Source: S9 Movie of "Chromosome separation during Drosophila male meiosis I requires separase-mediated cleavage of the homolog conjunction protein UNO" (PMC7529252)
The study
The authors examine UNO, a Drosophila protein, and test whether it has a part in how homologous chromosomes are held together and released in male meiosis I, which lacks crossovers.

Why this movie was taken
One live spermatocyte from a dissected testis is followed through meiosis I. It makes UNOnc-EGFP, UNO with two missense mutations in a candidate separase cleavage motif, driven by bam-GAL4-VP16, while normal endogenous UNO is also present (uno+). Magenta: His2Av-mRFP (histone, chromosomes). Green: UNOnc-EGFP. Drift-corrected maximum projection of 30 planes, 782 nm apart, every 45 s, spinning disc, 60x. The same sequence plays three times: green set to avoid saturating the bright dot associated with the XY chromosome pair; green enhanced to look for weak dots on autosome pairs; enhanced green alone in grey. The printed clock (h:min:s) starts at 0:00:00 and reads 1:11:20 at the end of the last repeat. The bar is labelled 30 µm in the first frame (perhaps meant as 3.0) and 2 µm in the last.

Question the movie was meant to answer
How do the chromosomes and the UNOnc-EGFP signals behave through meiosis I when normal UNO is also present?

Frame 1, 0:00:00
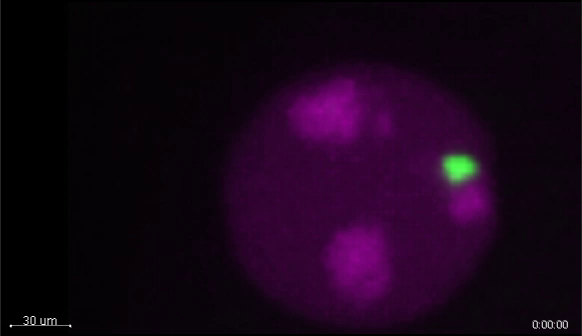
This spermatocyte is approaching its first meiotic division with three large chromosome territories still far apart inside a round nucleus. *Drosophila* males make no crossovers, so other linkers must hold homologs together until anaphase. Earlier work identified SNM and MNM as such conjunction proteins, helped onto autosomes by Teflon (PMC9612826), while X and Y pair mainly through their rDNA repeats. Linked homologs can be pulled toward opposite poles, and the resulting tension stabilises bipolar attachment. Separase, the protease activated at anaphase onset, could release them by cutting a linker. UNOnc-EGFP carries mutations in UNO's candidate cleavage site, so the movie asks whether this version persists and keeps homologs joined even though normal UNO is present.

For now the cell is in late prophase I. His2Av-mRFP marks loosely condensed territories near the nuclear periphery, and its unincorporated pool fills a sharply bounded sphere, so the nuclear envelope probably still confines it. The two largest masses are probably bivalents 2 and 3, and the faint small body near one of them may be chromosome 4. UNOnc-EGFP is concentrated in one compact, strong focus beside the third territory, which identifies that territory as the XY pair. No autosomal dots show, but this display setting would hide weak ones.

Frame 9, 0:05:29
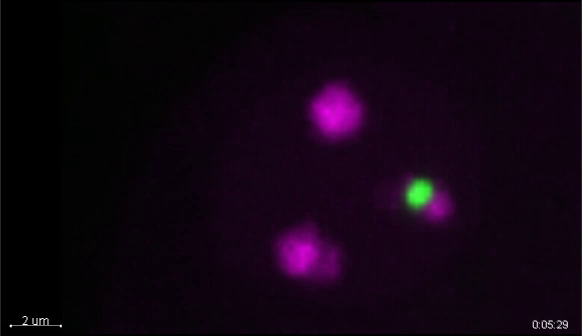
The spermatocyte has entered prometaphase I: its chromosomes condense and its nuclear envelope loses its barrier. The unincorporated His2Av-mRFP fades steadily inside a nucleus that stays clearly bounded through about 3:27; by 4:49 that boundary is largely gone, and a very faint haze has risen far beyond it, as expected if histone escapes into the cytoplasm. In *Drosophila* spermatocytes this breakdown is known to be partial, with membranes persisting around the spindle region. Rising Cdk1 activity probably drives both changes.

The autosomal territories shrink into brighter, compact masses but do not yet gather. Through 4:49 all three masses stay as widely spaced as before, and only at 5:29 does the XY pair start inward. That fits a nucleus still closed to microtubules, which in these cells are known to enter three to five minutes after barrier loss and then sweep the bivalents together (PMC5957430). A smaller lobe becomes distinct beside one autosomal mass, while the small body near the other merges with it in projection, so which is chromosome 4 remains uncertain.

The UNOnc-EGFP focus rounds up and tightens but stays single and attached to the XY chromatin. UNOnc-EGFP therefore persists through envelope breakdown, before separase is expected to act.

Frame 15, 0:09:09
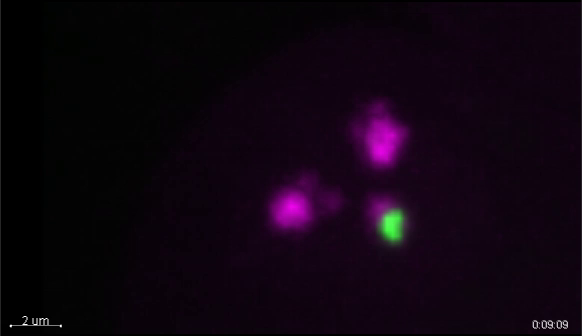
The bivalents are in active prometaphase, probably being pulled and turned by spindle microtubules as their kinetochores make and lose attachments. The three masses shift little until about 6:43, then move quickly and draw closer together, yet they have not formed one metaphase group. Uneven jerks like these would fit attachments that still lack stable bipolar tension, but neither microtubules nor kinetochores are marked.

The XY pair reorients most clearly. Between 7:19 and 8:33 its brighter chromatin passes from the outer side of the UNOnc-EGFP focus to the side facing the autosomes, as if the whole bivalent swivelled. The focus stays single and attached but becomes angular, perhaps because its chromosomes pull on it or because it is now seen from another side.

Both autosomal bivalents put out faint lobes that change position, possibly centromeric regions being drawn out; chromosome 4 could account for one. No homolog separation is visible, so conjunction appears intact.

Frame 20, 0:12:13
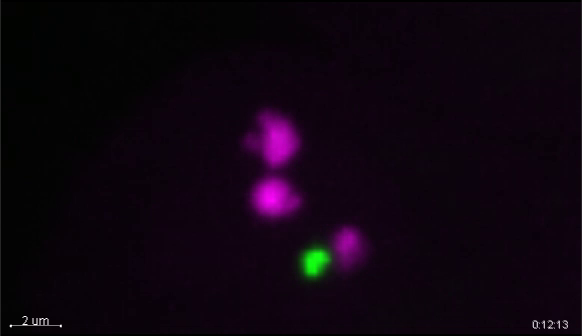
The bivalents are still in prometaphase, and the XY pair is the least settled: it probably keeps losing and remaking spindle attachments. The three masses hold their arrangement until 10:23, then the autosomal bivalents line up by 11:00 and the XY pair closes in on the nearer one. Between 11:36 and 12:13 the XY chromatin switches to the opposite side of the UNOnc-EGFP focus and the pair swings away from the autosomes. So rapid a reversal suggests that microtubules re-caught a kinetochore, although rotation of the whole bivalent in depth could look similar in projection.

The nearer autosomal bivalent shows two faint lobes on one side at 9:46 and 10:23, which shrink to one small bud by 12:13. They could be two centromeric regions pulled the same way, an attachment error that lacks tension and is normally corrected, or chromosome 4 nearby.

The focus stays single and strong beside the XY chromatin through these movements, and no homologs separate, so conjunction still appears to hold.

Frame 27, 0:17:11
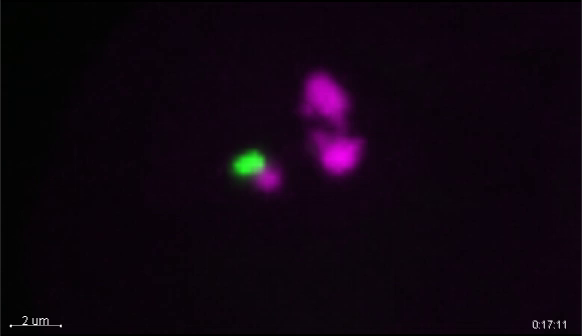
The XY bivalent is still searching for stable bipolar attachment, and it now crosses from one flank of the autosomes to the other. It approaches the nearer autosomal bivalent through 14:20, lies against it in projection at 15:46, with its UNOnc-EGFP focus facing the autosome, and by 17:11 sits well clear on the opposite side. Such a large excursion fits a kinetochore being captured and pulled by one pole, then re-oriented; rotation of the whole chromosome group could contribute. The images at 15:46 and 16:29 are virtually identical, so they cannot establish a real pause.

The autosomal bivalents stay together as neighbours. The nearer one again shows two faint lobes at 13:38, and at 17:11 two point toward the other autosome. If these are centromeric regions, both are probably pulled the same way, an uncorrected attachment, though chromosome 4 may contribute.

The focus elongates somewhat by 17:11, perhaps under tension or from a changed view, but remains single and on XY chromatin. No homologs part, so anaphase has not begun.

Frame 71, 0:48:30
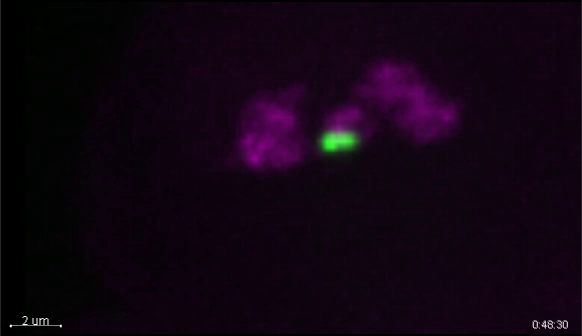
The spermatocyte completes metaphase I and enters anaphase, but its XY bivalent fails to separate. The autosomal bivalents gather into one group by 22:10 while XY still searches: it crosses them at 20:45, is back on its first side at 22:10, and stands on the opposite side at 23:35 and 24:18. Such jumps fit kinetochores being captured and lost, though rotation in depth may contribute. XY joins at about 25:43, and the compact group then holds, as expected once bipolar attachments are stable.

The group stretches by 41:23 and splits at 42:05 into two chromosome groups, so autosomal homologs are being released. The XY pair lags. Its UNOnc-EGFP focus sits on the inner side of one group at 43:31, elongated roughly along the division axis, and from 45:39 it lies between the groups with some XY chromatin. Opposing spindle pulls on still-linked X and Y probably stretch it. Meanwhile, the polar chromatin spreads and dims, consistent with telophase decondensation plus some bleaching.

The focus stays strong and undivided well past anaphase onset. In a sibling cell making cleavable UNO-EGFP beside normal UNO, the XY focus almost vanished within about 45 s at anaphase. The contrast fits UNOnc resisting separase and keeping X and Y joined.

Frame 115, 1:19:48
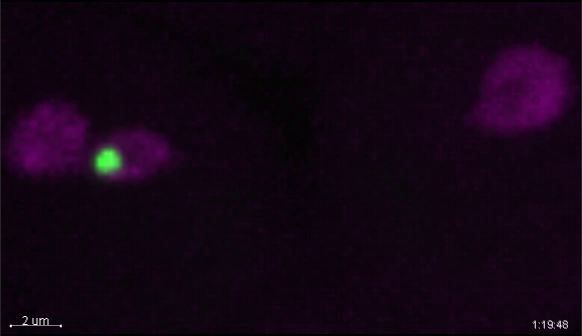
The spermatocyte finishes telophase I with X and Y apparently still joined and moving together into one daughter. As the autosomal sets pull away, the UNOnc-EGFP focus midway between them lengthens by about a quarter from 0:49:12 to 0:52:03 and becomes two-lobed along the division axis, as expected if the X and Y sides of one link are drawn apart without coming free. Between 0:53:29 and 0:54:54 XY leaves the midpoint for one set and the focus contracts into a compact body. Loss of one kinetochore attachment would explain both; rupture of the link should leave two foci. XY then stays beside that set, slowly closing in, while a dark cleft, perhaps the division boundary, appears between it and the far set.

The focus remains single and strong, with no counterpart at the far nucleus, so UNOnc has outlasted anaphase by more than 35 minutes. The XY chromatin keeps its His2Av-mRFP signal through the shift. Y is known to carry very little of this histone (PMC5957430), however, so the visible mass is probably mostly X, and the case that Y is still attached rests on the undivided focus.

The autosomal sets round into smooth, dim nuclei. The XY mass swells slightly but remains a distinct lobe, possibly a micronucleus. The far daughter would then lack both sex chromosomes.

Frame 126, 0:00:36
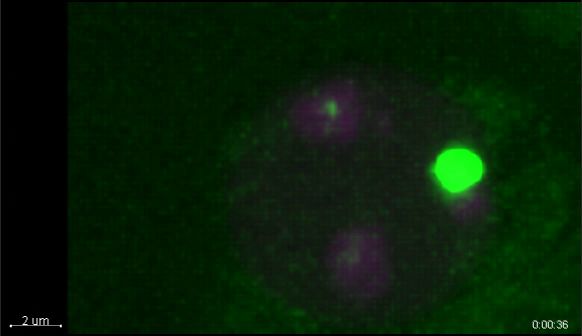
The XY pair stays in one daughter to the end of the first pass. From 1:19:48 to 1:26:12 its chromatin lies beside one autosomal nucleus without visibly merging, and its single UNOnc-EGFP focus persists more than 40 minutes after the poleward groups had separated. The far nucleus never gains a focus.

The sequence then restarts in the same late prophase cell, now showing that UNOnc also sits on autosomal bivalents. With the EGFP signal enhanced, one autosomal territory contains a small dot with a faint extension, and the other a weaker irregular patch; the first pass simply hid them. Autosomal homologs are therefore probably joined by far less conjunction protein, at few sites, than the XY pair, whose focus now saturates and only looks enlarged. The probable chromosome 4 body shows no clear dot.

The nuclear interior has a weaker diffuse EGFP-channel signal than the cytoplasm, which could be unbound UNOnc or autofluorescence. Whether the autosomal dots survive anaphase is the test this pass offers.

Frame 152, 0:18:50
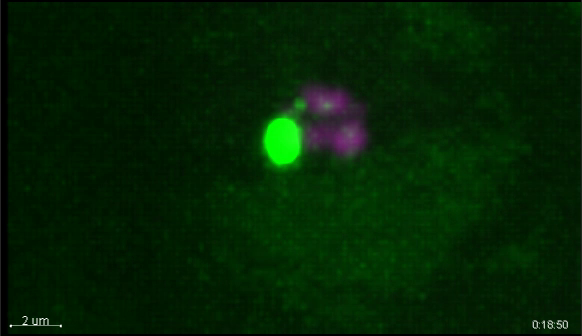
UNOnc stays on the autosomal bivalents through prometaphase, while their homologs are still joined and being moved about by the spindle. The stronger autosomal dot persists inside its condensing chromatin throughout. The weaker one is barely detectable at 3:24, shows at the chromatin edge at 12:31, and is a pale patch by 18:50, so its apparent loss probably reflects low signal or orientation rather than release.

By 18:50 the autosomes have drawn together beside the XY pair. One shows two lobes with the dot roughly between them, as expected if UNOnc marks a link between homologs pulled apart by opposing spindle forces, although overlap in projection could mimic this.

The enhanced display also corrects the earlier impression of a solitary XY focus. A small satellite dot adjoins it at 3:24 and 6:54, and a separate dot lies between XY and the autosomes at 18:50. These could be a minor XY site or chromosome 4, and they may not be the same dot. Anaphase has not begun.

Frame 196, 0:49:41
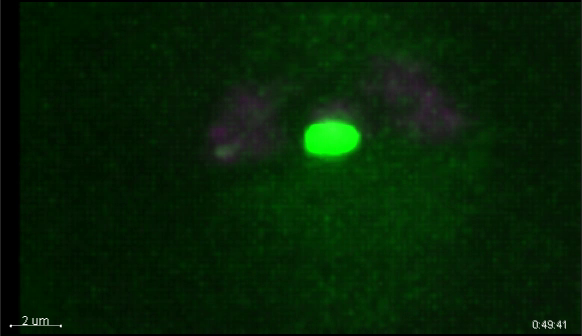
The spermatocyte separates its autosomal homologs while X and Y stay linked, and some UNOnc survives anaphase with one autosomal set. At 23:44 the autosomes form one mass containing several weak patches. XY joins by about 26:00, and the group stays compact through 39:10.

At 41:57 a UNOnc patch lies across the cleft opening between the autosomal groups, as expected of a link under load. By 43:21 it has become two specks; one travels with the nearer group, and the other fades beside XY within a minute or two. By 44:46 the far group shows two lobes, and both groups carry similar histone signal, supporting equal segregation of chromosomes 2 and 3. The surviving dot passes through its group and by 46:10 lies just ahead of the chromatin, poleward. It may mark chromosome 4 or a centromeric region, or be a UNOnc body off the chromosomes, as a sibling cell also seems to have.

Autosomal links thus fail although some UNOnc persists. Spindle force alone is an unlikely cause, because in a sibling movie of a cell with UNOnc but no normal UNO the chromatin stretched without parting cleanly; cleavage of normal UNO in shared links probably loosens them. The far denser XY focus elongates along the division axis, leaving XY midway: its link apparently resists what the autosomal links could not.

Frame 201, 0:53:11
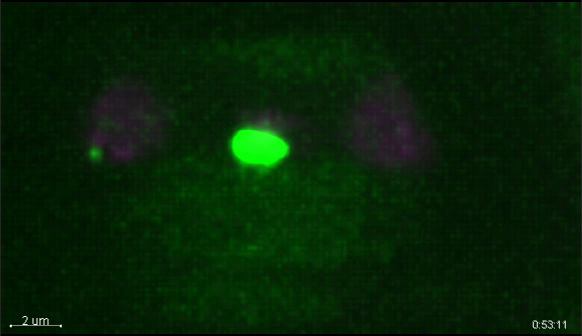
The spermatocyte moves into late anaphase, probably anaphase B, with X and Y still joined. The distance between the centres of the autosomal sets grows by about half, three quarters of it by 0:51:47, as expected if the spindle elongates. The identical images at 0:51:47 and 0:52:29 cannot show whether it then pauses.

XY stays almost exactly midway, with faint chromatin spreading to either side above the focus, so opposing pulls are probably balanced. The saturated UNOnc focus only tilts and is briefly notched here, but over the same clock times the first pass showed it lengthening by about a quarter and becoming two-lobed. The link is therefore probably stretched without dividing. The sets move apart by about ten times that increase, so most of the added distance is probably taken up by kinetochore fibres or stretched chromatin.

The autosomal sets round from crescents into ovals, perhaps as envelopes reform. The small UNOnc dot travels with one set, becoming compact at its outer, poleward edge, while the other set has no convincing match. That lead position would suit a site near a centromere or chromosome 4, but the dot lies so marginally that it could be off the chromatin.

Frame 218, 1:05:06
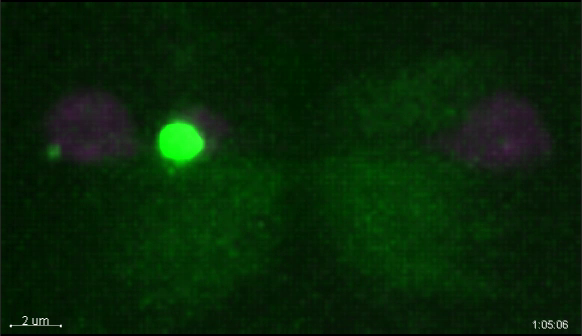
The spermatocyte's balanced pull on XY collapses, and the still-linked pair goes to one side before the cell cleaves. Between 0:53:11 and 0:55:17 XY leaves the midpoint for the set carrying the small UNOnc dot, while its focus changes from a bar to a rounder body, as in the first pass. Loss of the opposing kinetochore attachment would explain both, relaxing the link without cutting it. XY then nearly holds its distance to that set, closing in only slightly, with faint chromatin trailing toward the midzone.

The sets keep separating, ever more slowly, as anaphase B probably ends. From about 0:58:48 the cytoplasmic EGFP-channel signal is notched midway, and by 1:05:06 a dark gap splits it, consistent with cytokinesis, though no membrane is marked. XY lies clear of that gap.

The far set tapers toward the midzone from the time XY departs, perhaps from trailing arms, but gains no clear dot. The small dot stays with its original set, so UNOnc remains asymmetrically distributed.

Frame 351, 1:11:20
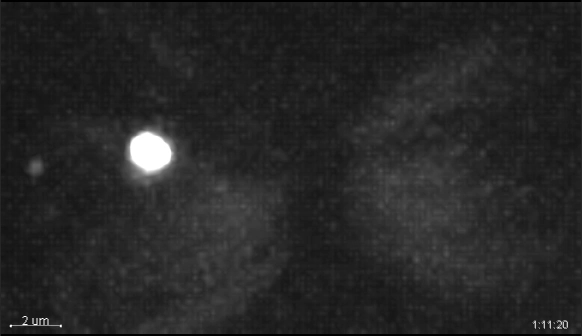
The division ends with X and Y apparently still joined in one daughter and UNOnc unequally inherited. The EGFP-only repeat shows the same sequence without chromatin signal: at 0:43:17 the patch between the parting autosomes is two specks, one soon fades, and the other rides poleward. That dot is still distinct at 1:11:20 on the poleward side of the compact, single XY focus, and no stable dot appears in the far daughter. In the second pass it becomes intermittent after about 1:11 and is last seen near the image edge at about 1:18, so its later loss is uncertain.

By 1:20:32 in that pass the gap between the daughters' cytoplasm is wider and both autosomal nuclei are rounder with stronger His2Av-mRFP, perhaps because reformed envelopes re-import free histone. The XY chromatin forms its own lobe, with the focus wedged between it and the autosomal nucleus. That fits a micronucleus, although one sex chromosome could have joined the main nucleus.

UNOnc thus apparently acts dominantly on XY, while the autosomes separated. In a sibling cell cleavable UNO-EGFP almost vanished from XY at anaphase onset; here UNOnc remains long afterwards. This supports separase release through UNO, although this movie reports no cleavage directly.

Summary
*Drosophila* males hold homologs together without crossovers, so linker proteins must resist spindle pull until anaphase, then let go. This spermatocyte began in late prophase I (0:00:00) with two large autosomal territories and an XY pair carrying a strong UNOnc-EGFP focus; enhanced display revealed weak dots on the autosomes. The nuclear envelope lost its barrier by about 0:05. Bivalents then moved and reoriented, XY most dramatically (0:12:13–0:24:18), probably while correcting spindle attachments. XY joined the gathered autosomes by about 0:26, and the group split at 0:42:05. XY remained between the autosomal sets, its focus stretched and two-lobed at 0:52:03. Between 0:53:11 and 0:55:17 XY left the midpoint for one set and its focus rounded. The cytoplasm divided around 1:05, and the autosomal sets became round nuclei. XY stayed beside one of them (1:19:48), its focus still single after 1:26.

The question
The movie answers this clearly for what this cell did, but only partly for mechanism. With normal UNO present, the autosomes apparently separated equally (0:44:46), while X and Y lagged, apparently linked, and went to one side (0:49:41, 0:55:17, 1:19:48). The XY focus stayed strong more than 40 minutes after anaphase. In the sibling movie of cleavable UNO-EGFP with normal UNO, the XY focus almost vanished within about 45 s at anaphase; after separase depletion UNO-EGFP persisted and chromatin bridged. Cutting an engineered UNO is enough to release homologs (PMC9767379). Together this fits UNOnc resisting separase and acting dominantly on XY. The dominance is incomplete: without normal UNO, UNOnc stopped the autosomes parting cleanly too, so normal UNO probably makes their links releasable. Limits remain: cleavage is not imaged, X and Y are not individually labelled, Y carries little histone signal (PMC5957430), expression is GAL4-driven, and each movie shows one cell.

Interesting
1. As the autosomes part, a UNOnc patch in the cleft becomes two specks (0:43:21); one fades and the other travels with one set until at least 1:11:20. The split and asymmetry are fairly certain, the identity uncertain: one homolog, chromosome 4, or a body off the chromosomes. Locus-specific tags or a chromosome 4 label would test this, and varying the UNOnc to UNO ratio would show whether more UNOnc blocks autosomes too.

2. XY leaves the midpoint within about two minutes, just as its stretched, two-lobed focus shortens. One kinetochore attachment may have failed, relaxing an intact link. The movement is clear, the cause a guess. Imaging kinetochores and microtubules, or laser-cutting one fibre, would test it.

3. XY chromatin forms a lobe distinct from the neighbouring nucleus (1:19:48), possibly a micronucleus. Projection could hide a connection, so confidence is moderate. Lamin and nuclear import markers with X and Y probes would show whether it has its own envelope and contains both chromosomes.

